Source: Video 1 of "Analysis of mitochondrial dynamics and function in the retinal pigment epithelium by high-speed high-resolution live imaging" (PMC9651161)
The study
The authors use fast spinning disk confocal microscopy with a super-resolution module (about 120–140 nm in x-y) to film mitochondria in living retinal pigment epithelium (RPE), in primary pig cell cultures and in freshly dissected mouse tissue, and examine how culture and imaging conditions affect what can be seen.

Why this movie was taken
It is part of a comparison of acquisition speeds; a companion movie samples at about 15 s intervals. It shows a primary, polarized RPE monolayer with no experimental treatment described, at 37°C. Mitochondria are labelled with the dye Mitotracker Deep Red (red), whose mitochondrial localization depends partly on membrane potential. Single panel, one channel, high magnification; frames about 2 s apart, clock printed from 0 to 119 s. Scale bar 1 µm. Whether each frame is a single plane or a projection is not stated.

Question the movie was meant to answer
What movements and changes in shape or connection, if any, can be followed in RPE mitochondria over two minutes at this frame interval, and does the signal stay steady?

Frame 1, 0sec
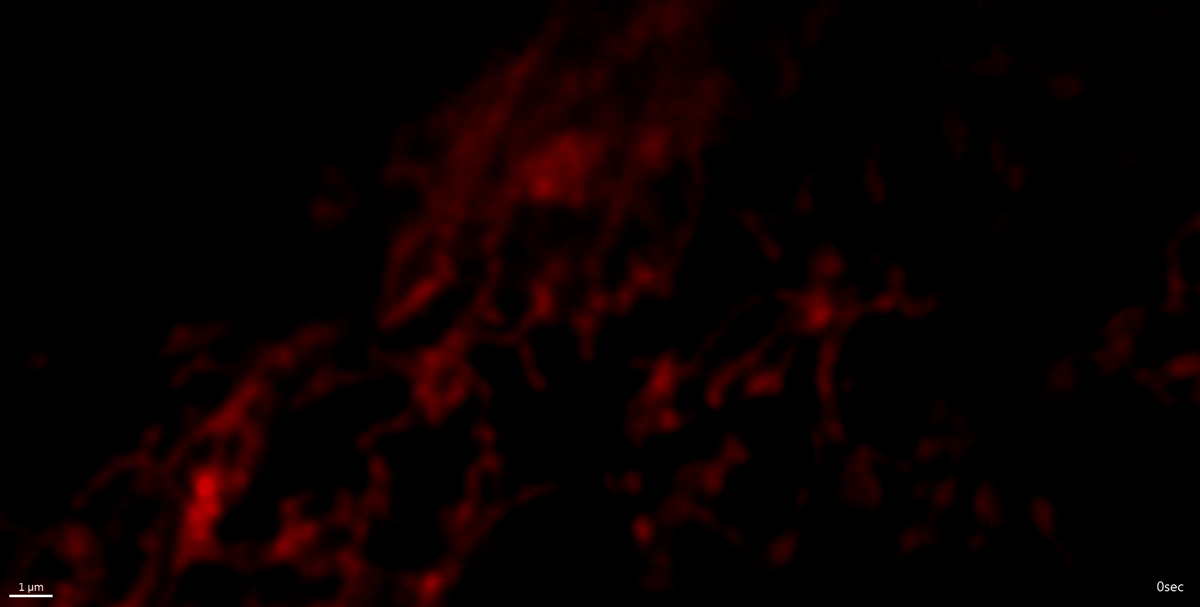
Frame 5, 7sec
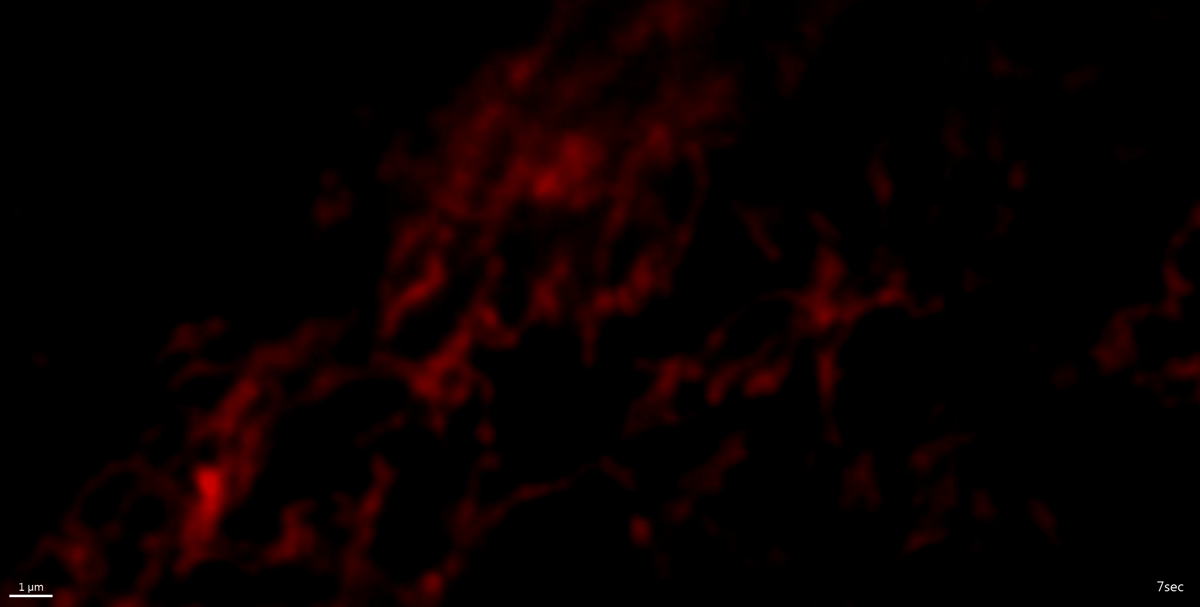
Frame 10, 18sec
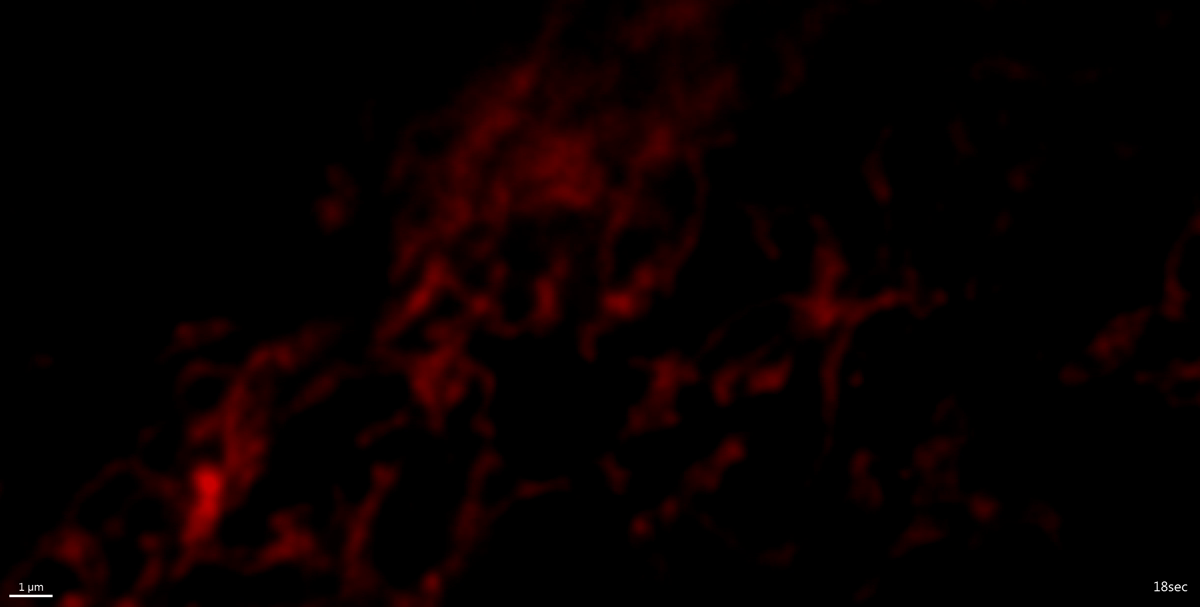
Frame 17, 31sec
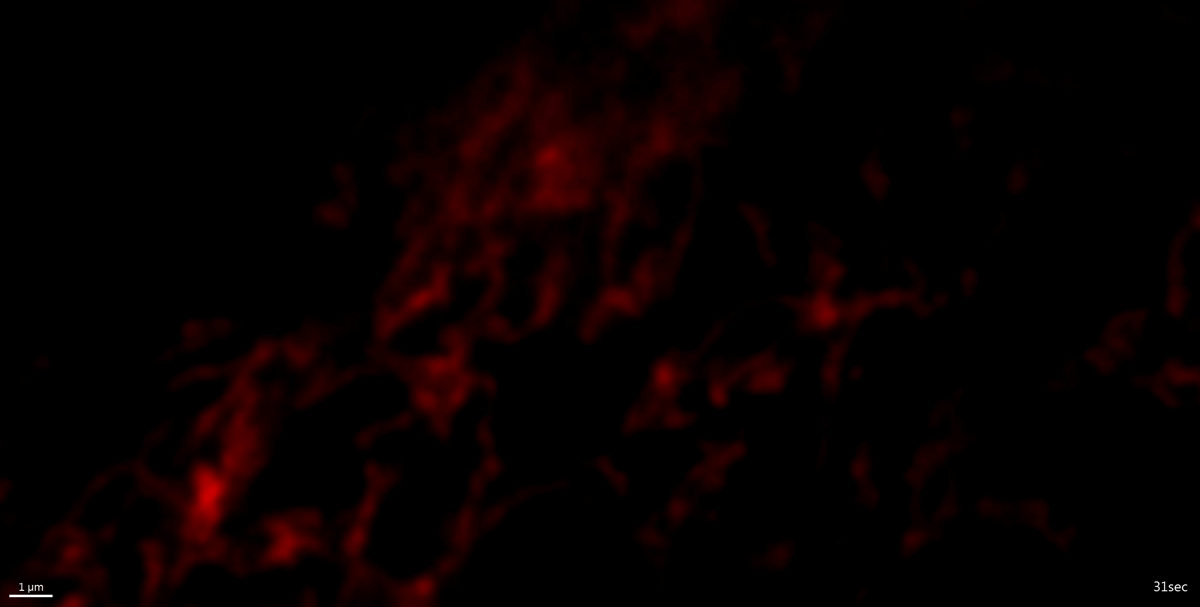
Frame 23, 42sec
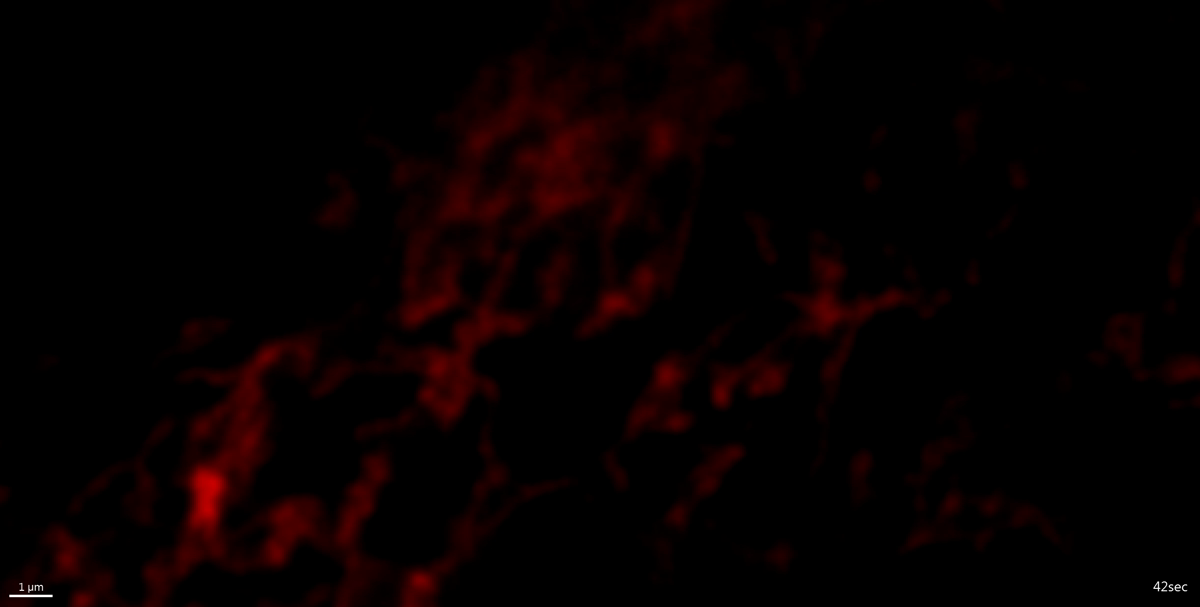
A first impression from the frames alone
A very thin mitochondrial thread joins two mitochondrial groups, disappears, and the rod at its end folds into a loop. Seen: from the first frames to about 43 s, a faint, nearly straight thread about 1-1.5 µm long runs from a short rod beside the bundle to the left side of the knotted junction. It is much thinner and dimmer than the tubules at either end. It is barely traceable at about 53 s and no longer visible by about 58-60 s. Over the same interval the rod at its bundle end closes against the hooked bundle end and forms a loop. The earlier notes do not describe this link. Established elsewhere: thin mitochondrial nanotunnels and motor-pulled tubules can connect distant mitochondria. Inference: the thread may be a tensioned nanotunnel-like link whose release lets the rod recoil. Bleaching of a near-threshold thread is a serious alternative, but it does not by itself explain the rod's rearrangement.

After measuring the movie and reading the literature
A thin mitochondrial link breaks and shrinks back
In one event in one living retinal support cell, a thin mitochondrial strand about one micrometre long bridges two mitochondrial groups for almost a minute, is lost near one end, and its stub shortens toward the other group in about six seconds, while the end of the rod it had touched stays put.

Mitochondria can put out thin tubules that reach neighbours, retract or break. The question was whether a faint thread in this RPE movie is real, whether it is lost rather than bleached, and whether its loss makes a rod fold up. All of this rests on one event. Depth, membrane continuity and pulling force could not be tested.

The thread is real. A dim strand links a short rod near the bright bundle to the left arm of a knotted junction. Its weakest point is above zero in 25 of 25 first frames, and zero in all 34 frames from frame 32 (57.6 s). It is about 0.25 µm across, against 0.43 µm for the rod, so thinner but near the limit of filtered images.

Bleaching is a serious worry: displayed signal falls 47%, most background is clipped to zero, and 14-24% of equally faint ridge pixels elsewhere darken in place. Dimness alone therefore proves nothing. Behaviour says more. The strand is brightest about 30 s in, nearly vanishes and returns, and opens beside the rod. The knot-side stub then shortens by 0.5 µm in 5.6 s with about 1 px of drift. None of 27 later intervals shows a move that large, at any of four thresholds. The receiving arm brightens by 80%, the largest rise in its record, though this box was chosen after seeing the event, and a larger box also jumped early in the movie. Neighbouring structures keep their sharpness, but the knot dims and the hook brightens, so a shift in depth is not excluded.

The first reader's mechanism mostly fails. If the strand pulled on the rod, the rod should spring back. Its end instead stays within 10 px from frame 27 on; the opposite stub retracts. Bridging between hook and rod roughly doubles from about 43 s, before the final loss, although earlier values overlap. The closed loop does appear in frames 32-34, so some contribution from release remains possible.

The best account is a thin tubule from the junction, lost at the rod and drawn back, with a separate joining of hook and rod.

Fig. 2B shows this knot, but for 16 s and with arrows on other tubules. Retrieval and division of thin tubules are described in cell lines (PMC10998583), as are extending and retracting tubules of 80-350 nm (PMC7478960). Thin links come or go in 2 of 4 other movies, by eye; none shows the full sequence. This is one modest example, in primary RPE, of a known kind of event.

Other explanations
1) Movement in depth. For: knot dims, hook brightens, junction rearranges at frame 33; plane or projection unstated. Against: sharpness of rod, knot and lower arm hardly changes, and the tip moves progressively over four frames. Not excluded; includes two mitochondria that only overlapped in projection. About 16%.
2) Bleaching plus clipped background. 64-74% of pixels read zero and displayed mean falls 47% (the paper plots about 10%). 14-24% of comparable faint ridge pixels darken in place, 4-7% with nothing left within 0.2 µm. The contiguous-segment control had 4 segments, 2 of which darkened: uninformative. Against as sole cause: strand brightest at frame 18; tip moves; arm brightens. About 8%.
3) Tensioned nanotunnel whose release makes the rod recoil. For: retracting stub; loop closure within 1-2 frames of final loss. Against: the stub on the other side moves, the rod end does not, and hook docking had begun. About 5%; other causes about 1%.

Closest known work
Nearest: PMC10998583 (opened in part). Same: thin tubules protrude from mitochondria and are either retrieved or disconnected at the tubule-body junction or within the tubule; tensile force drives disconnection. Different: COS-7 and other cell lines, outer-membrane marker, hundreds of events; tubules that fused with another mitochondrion were excluded; loop closure not in the passages read.
PMC7478960 (opened in part): KIF5B-driven tubules extend and retract, 80-350 nm wide, a range that includes this strand's apparent width. Different: COS-7, mtDNA transport.
PMC6513570 (abstract only): nanotunnels by electron microscopy in human muscle; static.
PMC10997448 (abstract only): review including nanotunnels and donut mitochondria.
PMC9651161 (source, opened): fusion and fission in these cells; no account of this event.
Left as new: one example in polarised primary RPE. No search hit described it there.

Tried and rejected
Drift: about 8 px rightward by frame 31 but about 1 px during the retraction. Summed frame-to-frame drift underestimated it and was not used. The a check bulb tracker locked onto the knot edge before frame 34 and was not used. Rod segmentation merged with the hook in several frames, so its angles were not used. Contiguous-segment bleaching control: only 4 segments, uninformative. The un-normalised 43% brightening was dropped as evidence because a 46% jump occurs at frames 1-2.

